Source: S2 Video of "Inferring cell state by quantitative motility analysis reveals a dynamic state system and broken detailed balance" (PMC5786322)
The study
The authors wrote software, Heteromotility, that extracts many motion features from tracked cells in timelapse images, and groups cells into motility states by clustering. They apply it to mouse embryonic fibroblasts (MEFs), myoblasts and muscle stem cells.

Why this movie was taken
It is an example of MEFs transformed by overexpression of c-Myc and HRas-V12 (MycRas MEFs, a cancer model); a companion movie shows wild-type MEFs. Single panel, DIC, 20X air objective, sparse culture, no fluorescent marker. The number beside a cell is the motility state (cluster) assigned to it; colour-coded circles mark positions that cell has visited, tracked by its centroid. Not every cell is tracked. The T label, T18 to T93, is not explained; it matches a frame count. Methods give 6.5 min per frame, with 8 h or 10 h of imaging stated in different places. No scale bar.

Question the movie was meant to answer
How do individual transformed MEFs move over time, and what does the path of a cell assigned to a given motility state look like?

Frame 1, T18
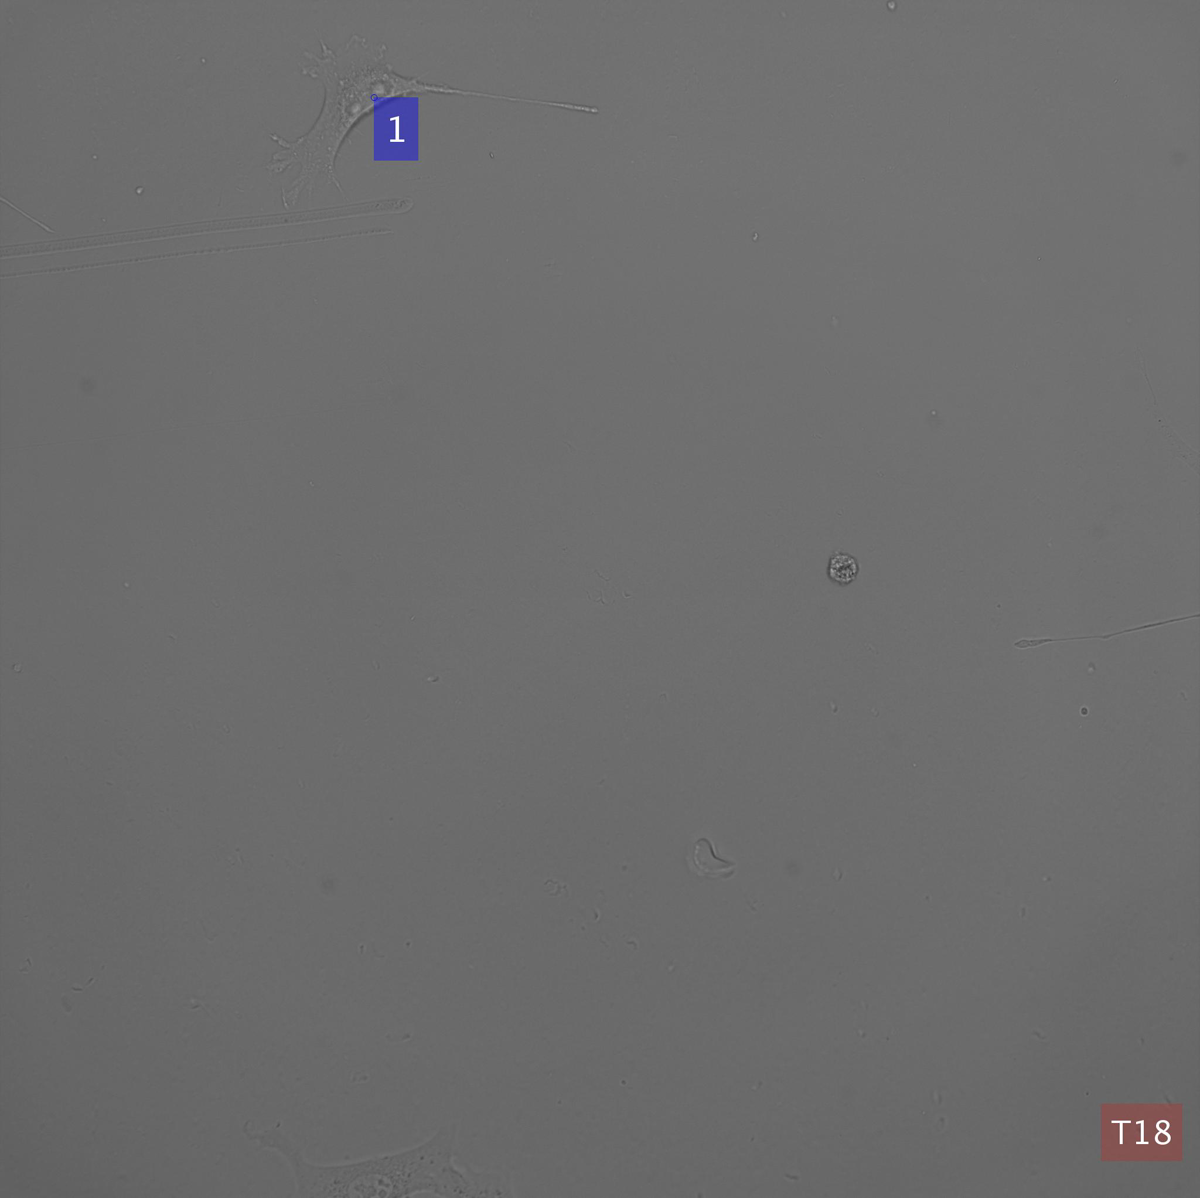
The tracked transformed fibroblast is crawling or poised to crawl, with a clear front and rear. It spreads a broad lamella with two lobes and ragged, finger-like margins on one side, and draws out a long, thin tail on the other, with what is probably the nucleus near the tail's base. The smooth, concave edge between the lobes suggests a contractile margin under tension, held by adhesions at either end.

In fibroblasts generally, Rac- and Arp2/3-driven actin assembly pushes the front, integrin adhesions grip the substrate, and Rho-driven myosin contraction pulls in the rear. HRas-V12 is locked in its GTP-bound form and signals through ERK and PI3K, which can speed protrusion and adhesion turnover; c-Myc mainly drives growth and proliferation programmes.

The culture is sparse: another spread cell lies at the lower border, and a thin process enters from the right border. With no neighbour in contact, the tracked cell's path should mostly reflect its own machinery. The small, granular sphere is probably a dead cell or fragment.

The experiment asks what path accompanies motility state 1. A single frame shows polarity, not movement; the shape predicts travel toward the lobed side, with the tail following.

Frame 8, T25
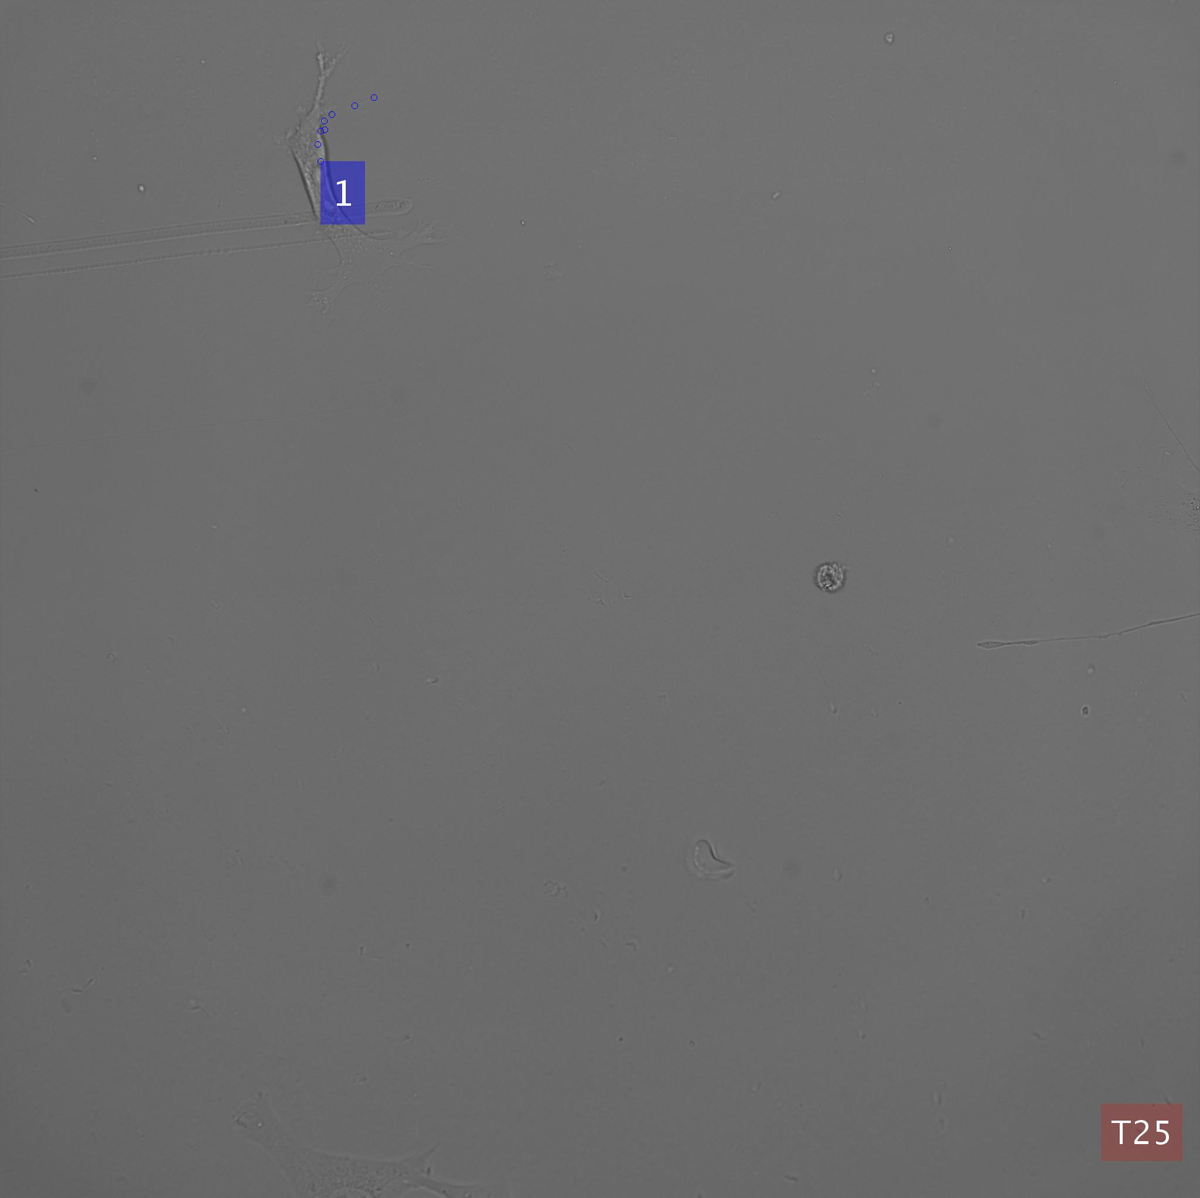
The tracked fibroblast has settled the competition between its two lobes and turned. The lower lobe became the front, pushing a branched lamella across the fixed, scratch-like lines, while the upper lobe narrowed into a thin new tail. The old tail, still long and straight at T20, recoiled within one frame interval and was gone by T21. The centroid path shows the turn: long steps toward the lobed side, a near-stall, then renewed travel toward the winning lobe, within roughly 45 minutes at 6.5 min per frame. So the predicted direction held only at first.

Release of the tail's adhesions, with myosin contraction and elastic recoil, would fit so sudden a loss, although the centroid's longest steps came just before it. Rac activity and actin assembly then probably concentrated in one lobe, while tension and Rho signalling suppressed the other. None of this is labelled.

The process entering from the right border lengthens at its swollen tip, and the lower cell extends a ruffled arm, so protrusion is not unique to the tracked cell.

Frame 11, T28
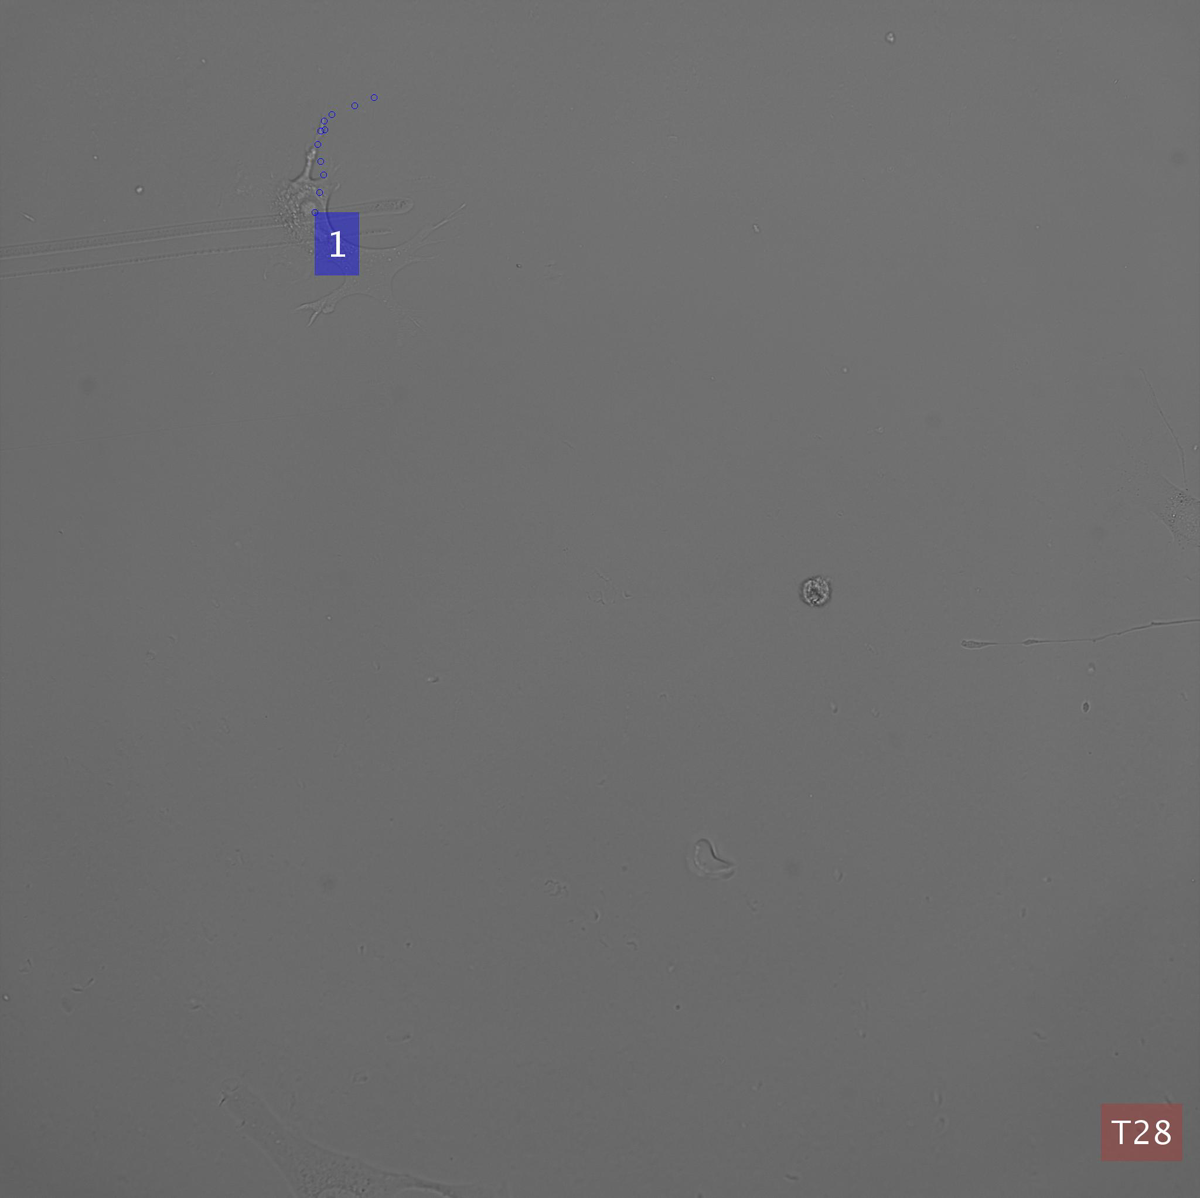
The tracked fibroblast completes the turn by releasing its new rear. Its nucleus and cell body advance in fairly even steps from T25 to T28, while the tail stays long and anchored until T27. By T28, the tail has shortened to a stub and the body looks broader and flatter. Forward movement therefore came before tail release. Traction from the front probably pulled the body forward, stretching the tail until its adhesions failed or disassembled, and actomyosin contraction and elastic recoil drew it in.

The front is not one stable sheet. Two of its fan-shaped tips narrow into spiky arms, while a faint lobe spreads between them. Actin assembly has probably shifted to that lobe, leaving the arms as adhesive anchors under tension, as the concave edges suggest. The next heading is still contested.

Elsewhere, the lower cell's arm and the process from the right keep lengthening. The granular sphere drifts without protrusions, supporting a loose, probably dead cell or fragment.

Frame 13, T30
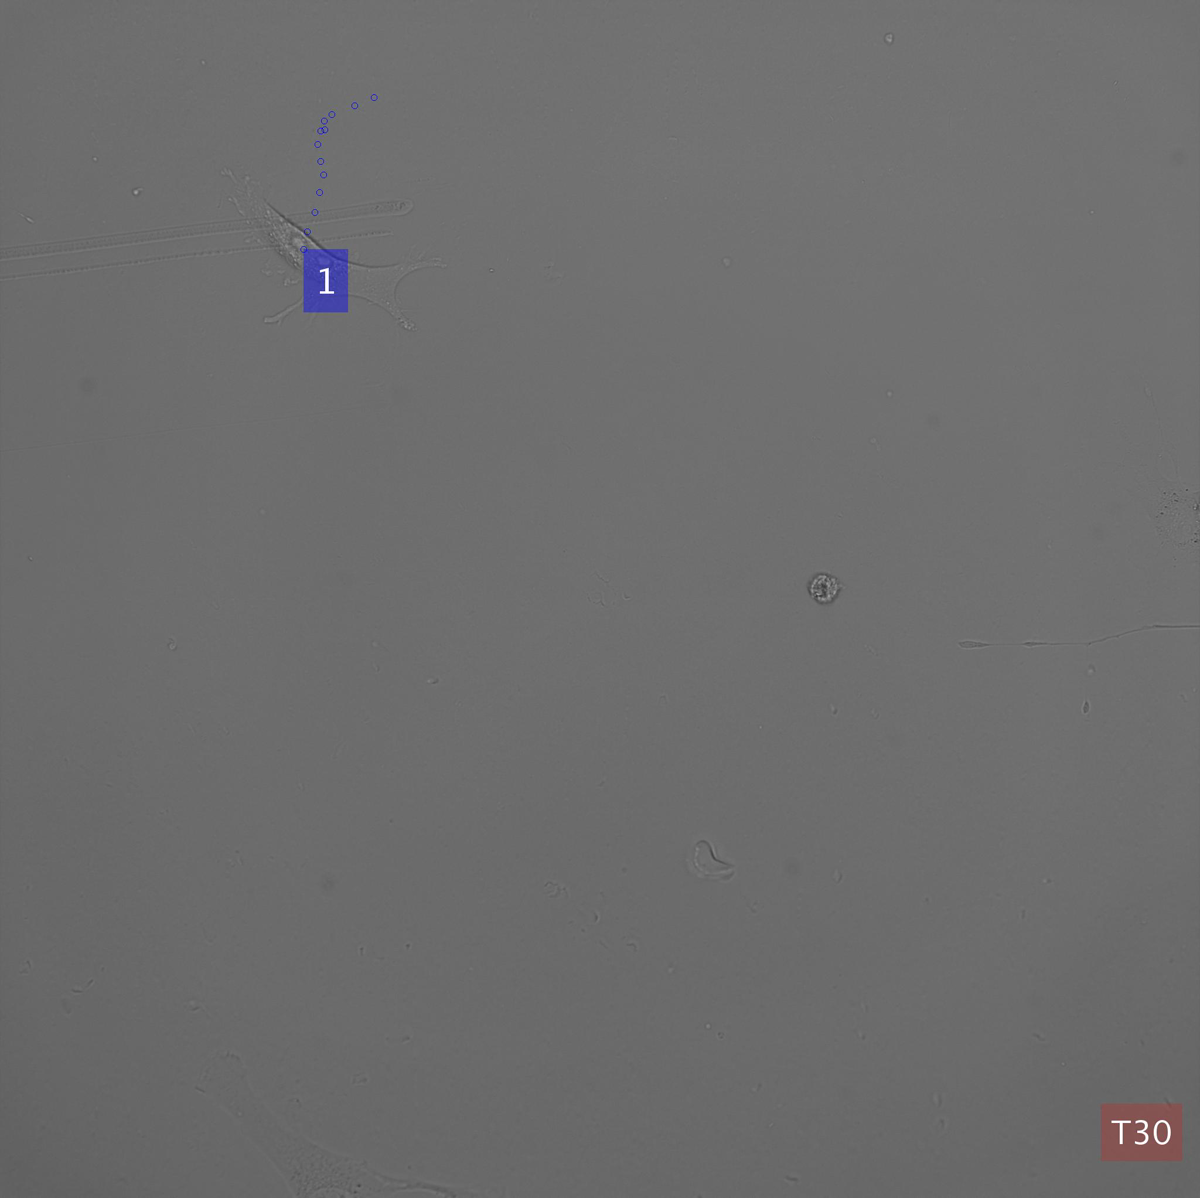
The tracked fibroblast has finished absorbing its tail and is repolarising along a new, oblique axis. The remaining tail stub is gone by T29, when the body looks squat and angular. By T30 the body has stretched out, with a new ragged protrusion on the side away from the branched front. Loss of the tail probably removed the old rear, and freed membrane and actin may have helped feed protrusion at this new site.

The front keeps its branches, but they are remodelling: the arm nearest the scratch ends swings away from them, and the faint lobe gives rise to a blunt-tipped arm. My guess that this lobe would dominate is therefore weakened. The smooth edge along the body, and the arc between two arms, suggest actomyosin tension between adhesions.

Despite this reshaping, the centroid advances in two similar steps on nearly the same heading, so opposing protrusions have not yet stalled travel.

The lower cell's arm lengthens further, while the process from the right has nearly paused.

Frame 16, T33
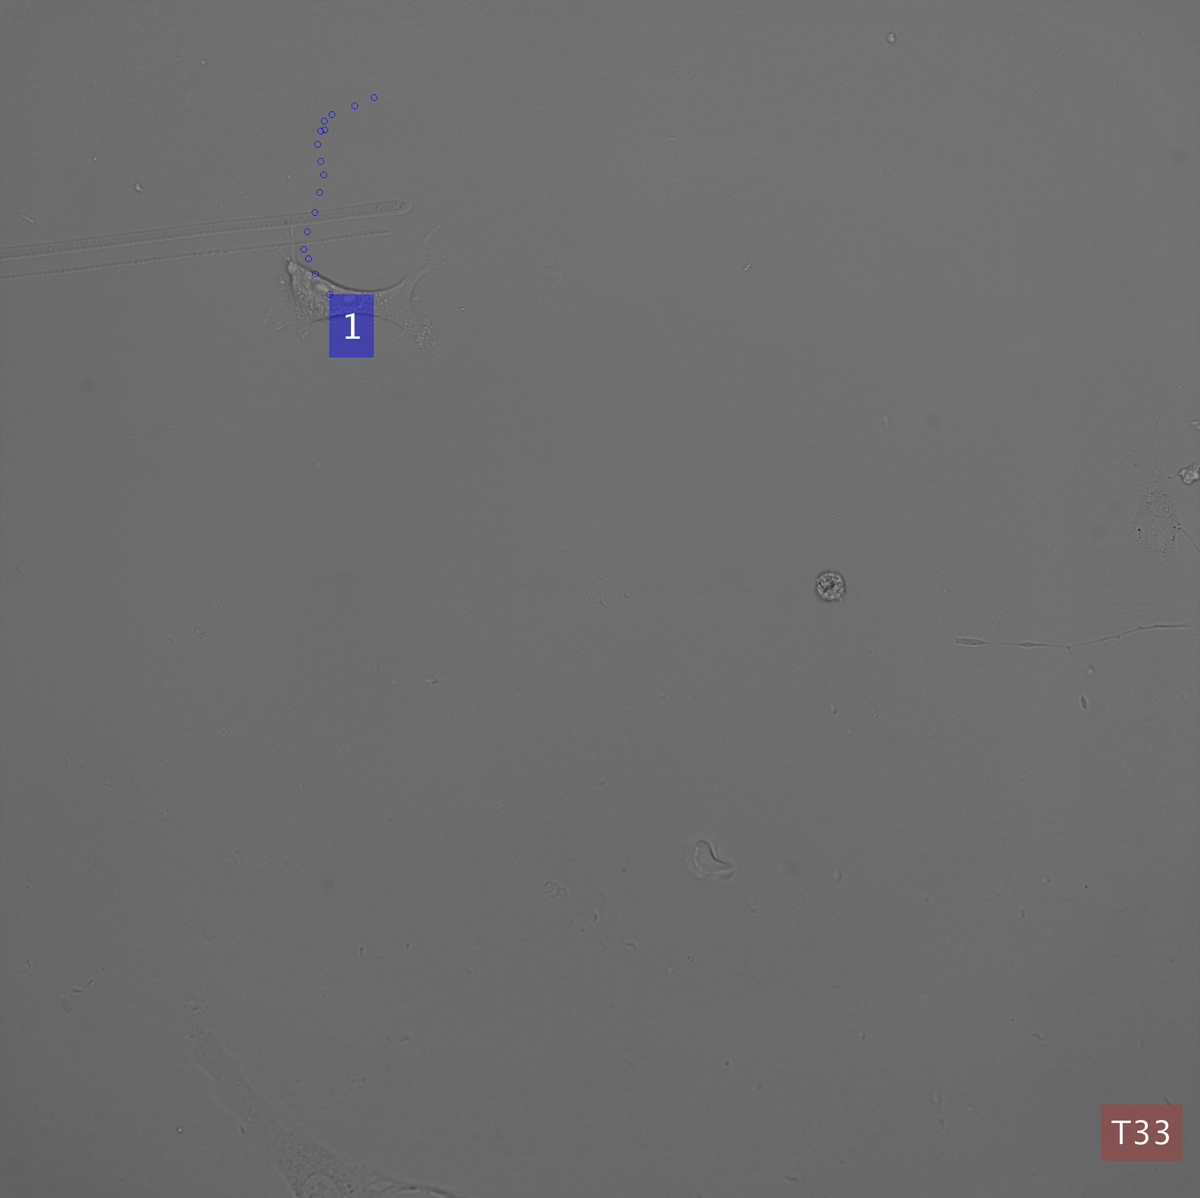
The tracked fibroblast settles its latest tug-of-war in favour of the branched side. The opposing protrusion that appeared at T30 narrows to a thin strand by T32, then collapses into a blunt corner by T33. It served briefly as a rear rather than a lasting second front. The centroid step roughly halves at T31, then lengthens through T33 as the path curves toward the branched arms. Opposed traction probably slowed the body, and adhesion release with actomyosin shortening then let it advance. This is a second, faster round of the earlier stretch-and-release.

The winning side is still split. The arm nearest the scratch ends reaches back toward them, and the arm grown from the faint lobe also broadens, so both now end in ragged fans. The third, oldest arm, beneath the cell body, is the one that shrinks. The long, smooth concave edge behind the fans suggests sustained tension between adhesions.

The lower cell's arm advances further, and a granular, spread cell moves in from the right border. The thin process nearby remains paused.

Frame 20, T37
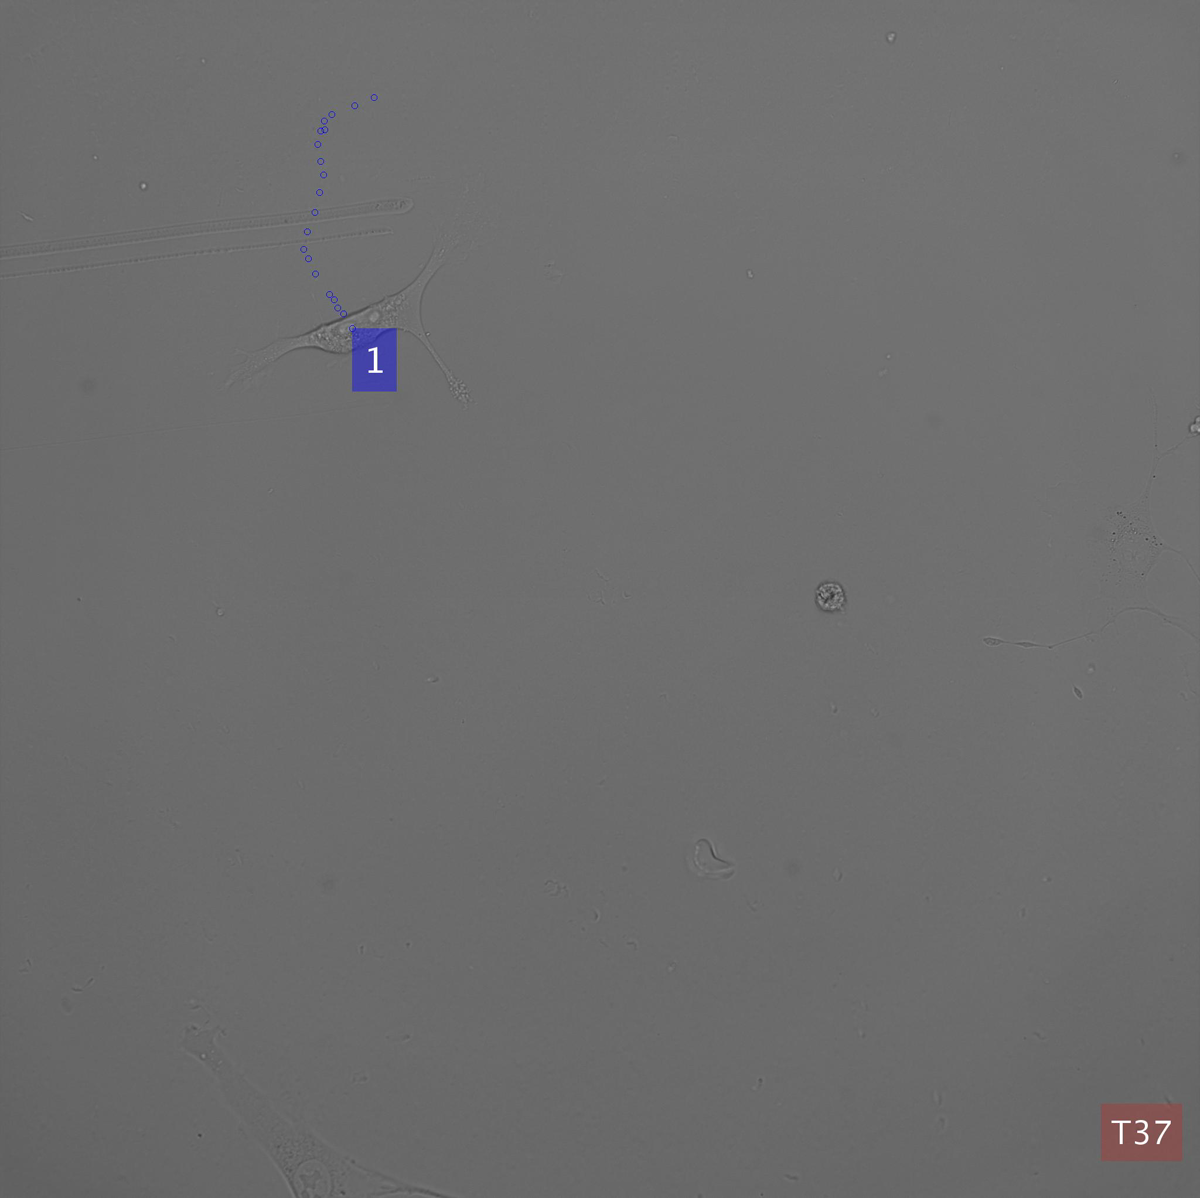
The tracked fibroblast is now pulled between three arms, so it reshapes strongly but travels little. The T33 reading that the branched side had won was premature: a faint lobe on the opposite side grows into a long, ragged arm, and the body narrows and tilts into a spindle. Opposing traction probably explains the three short centroid steps to T36. The step to T37 is about twice as long but keeps a similar heading, so the cell slowed without reversing.

The two older arms diverge. The one passing the scratch ends thickens at its base and feeds a faint fan, suggesting continued actin assembly. The other lengthens until T36 but thins to a strand with a knobbly tip, which may be turning from front to tether. The smooth arc between them suggests cortical tension.

At the right border, the thin process retracts at its tip and bows, implying lost tension, while the granular cell moves further in. More of the lower cell's body enters view.

